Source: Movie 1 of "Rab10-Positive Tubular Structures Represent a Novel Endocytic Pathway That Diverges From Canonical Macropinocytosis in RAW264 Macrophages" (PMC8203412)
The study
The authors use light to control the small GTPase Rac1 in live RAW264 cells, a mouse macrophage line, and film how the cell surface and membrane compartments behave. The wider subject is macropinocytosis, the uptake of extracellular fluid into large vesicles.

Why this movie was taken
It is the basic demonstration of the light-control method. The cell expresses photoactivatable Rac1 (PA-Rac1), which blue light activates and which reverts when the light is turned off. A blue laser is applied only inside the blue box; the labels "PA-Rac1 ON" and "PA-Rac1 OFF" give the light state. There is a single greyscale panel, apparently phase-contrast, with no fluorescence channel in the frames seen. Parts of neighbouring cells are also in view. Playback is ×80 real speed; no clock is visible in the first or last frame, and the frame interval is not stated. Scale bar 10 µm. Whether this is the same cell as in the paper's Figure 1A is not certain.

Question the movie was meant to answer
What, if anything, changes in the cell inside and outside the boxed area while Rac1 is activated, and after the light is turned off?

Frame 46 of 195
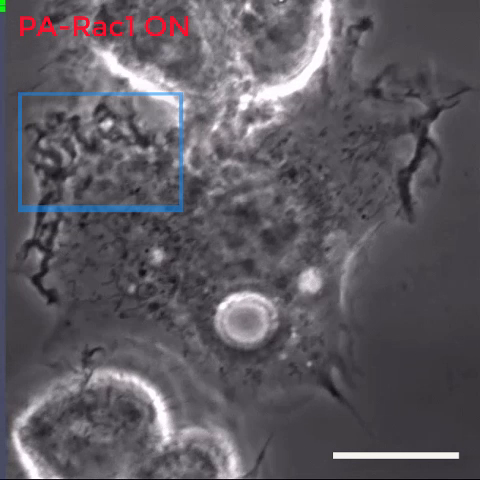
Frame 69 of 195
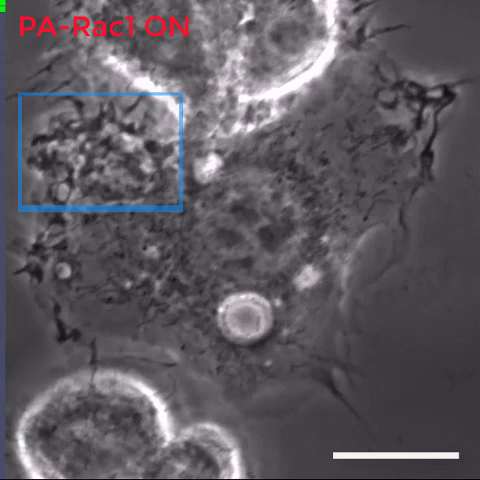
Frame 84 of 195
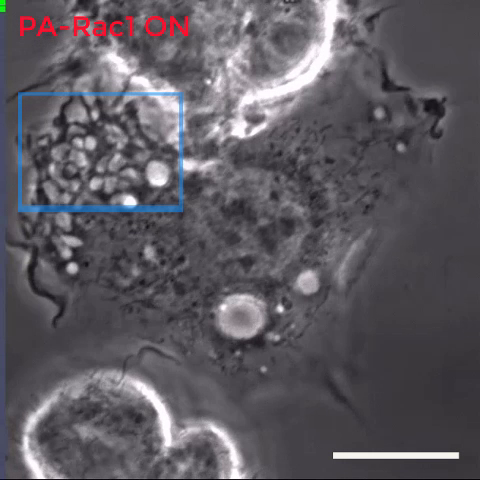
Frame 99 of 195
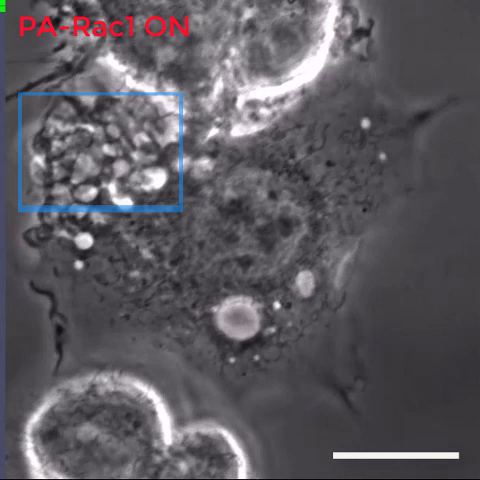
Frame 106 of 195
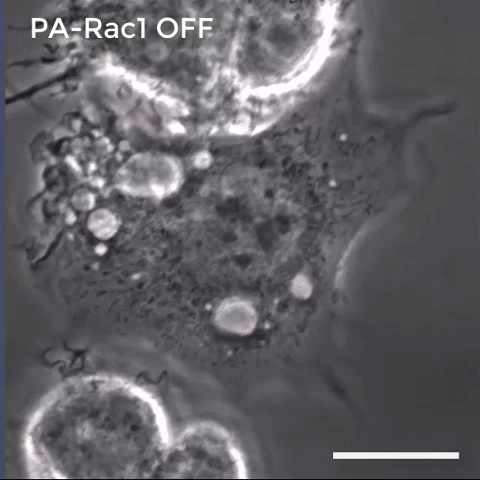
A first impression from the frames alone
Phase-bright compartments appear across the cell at about the same time under unchanged light. Seen: for roughly the first 69 frames the lit surface makes mostly folds with few bright pockets. By frames 77-84 it is packed with bright compartments. In the same few recorded images bright bodies form below the box, two small vacuoles appear at the far margin as its ruffles subside, and bright dots stand out near the ringed vacuole. The light label does not change. Inference: a delayed cell-wide condition, such as a fall in membrane tension, a build-up of phosphoinositide signalling or adaptation downstream of Rac1, may permit folds to become cups. Cell thickening or a focus shift could also raise contrast everywhere at once.

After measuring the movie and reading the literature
Vacuoles brighten together, but form at different times
In one light-stimulated macrophage, bright fluid-filled pockets seem to appear everywhere at one moment, but at three of four sites they can be traced to pockets begun at different times and at the fourth the spots were already there; why they brighten within the same minute is unresolved.

What cannot be tested comes first. There is one cell and one light onset, with no fluid dye, z-stack, tension, Rac1 or lipid readout, and none of the four other movies opened has a boxed light onset in phase contrast. Any cause is inference.

When Rac1 is activated in one corner of this macrophage, folds and pockets form, and the corner later fills with bright bodies. The first reader saw bodies appear at four sites almost together and proposed a delayed cell-wide condition that lets folds become cups.

Brightening is real at three of the four sites. Strong blobs in the box rise from 7 to 25 between frames 69 and 91, bodies below the box brighten, and both far-margin vacuoles become compact and bright. At the fourth site, beside the ringed vacuole, dots are present from the start.

A common start is not supported. Weak pockets in the box accumulate steadily from early frames, those below it are visible by frames 48-62, and the far pockets by about 58-61 and 73. The pockets are staggered; some brighten later.

Brightening itself is more synchronous than that. All six traced bodies gain contrast between frames 73 and 76, although they were chosen for being bright later. Among puncta chosen without that bias, 46 of 74 in the lit cell away from the box gain at the same step, the strongest of 15 steps. This counts for a shared change, but it includes structures that already existed, so it does not show cup formation switching on.

Is it optical? The evidence is mixed. Neighbouring puncta also gain, one image later (44 of 69), but a tile test that clearly flags the jump at frame 106 finds at most 2 outlying tiles per region at frames 76 and 80. Fine contrast rises by about 9.5% in the lit cell and only 2-3% in its neighbours, which slightly favours a change in the cell, such as thickening as its margins retract.

The paper and the same laboratory's review already report that continued irradiation accumulates unclosed cups. Figure 1A shows the filled box at 6 minutes; Figures 3 and 8 and Supplementary Figure S1 treat closure and markers of single compartments. In what I read, none compares onset across sites. Movies 3 and 9 show pockets becoming bright vacuoles, untimed.

The known accumulation of cups, begun at different times, is the best-supported account. Why several bodies in this one cell brighten in the same minute remains open.

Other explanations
1. Whole-cell thickening as margins retract, raising phase contrast. About 13%. For: far margin retracts at 76-95; fine contrast rises 9.5% in the lit cell against 2-3% in neighbours. Against: neighbour puncta also gain, one image later; no z data. It could add to the preferred reading.

2. Cell-wide permissive state (tension, PIP3, adaptation). About 12%. For: same-step brightening at several sites under unchanged light. Against: staggered pockets; pre-existing dots. The paper finds premacropinosome formation PI3K-independent, which argues against PIP3 for cup formation but not for closure. Tension untested.

3. Small focus or optical change. About 10%. For: neighbour dip and punctum gain. Against: the tile test, which catches frame 106, finds no field-wide change at 76 or 80; gains of 2-10% cannot make the new vacuoles.

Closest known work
Nearest opened: PMC8203412 (source) and PMC4179697 (same laboratory's review). Same: cups accumulate during continued irradiation and close after it ends. Differs: neither, in the passages read, times pockets at several sites in one cell. What is left as new is only this timing description in one cell.

Not opened (abstracts only): PMC8355319 (macropinosomes mostly from ruffle collisions); PMC4900667 and PMC13279283 (protrusion raises membrane tension with long-range effects in migrating cells).

Fujii et al. 2013, the original PA-Rac1 macropinocytosis paper, could not be reached, so it may already show this.

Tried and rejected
- My first draft gave a small optical change as part of the main explanation. The tile test did not support it, so it is now a rival. Also, the nucleus's registered correlation did not dip at 76 or 80 (0.914, 0.946; median 0.924), the top neighbour stayed normal (0.956, 0.953; median 0.957), and an equal neighbour contrast step occurs at frame 54.
- Simple Laplacian sharpness: no step at 76.
- Punctum test below the box: n of 6-15 per step, too few; only 2 of 6 rise at 73-76.
- Tracks 'below_round' and 'box_big' followed wrong targets and were discarded; onset there was read by eye.
- Constant background as a check on display scaling is weak: the region contains the drawn scale bar.
- Movies 2 and 15 have no phase panel or light box.

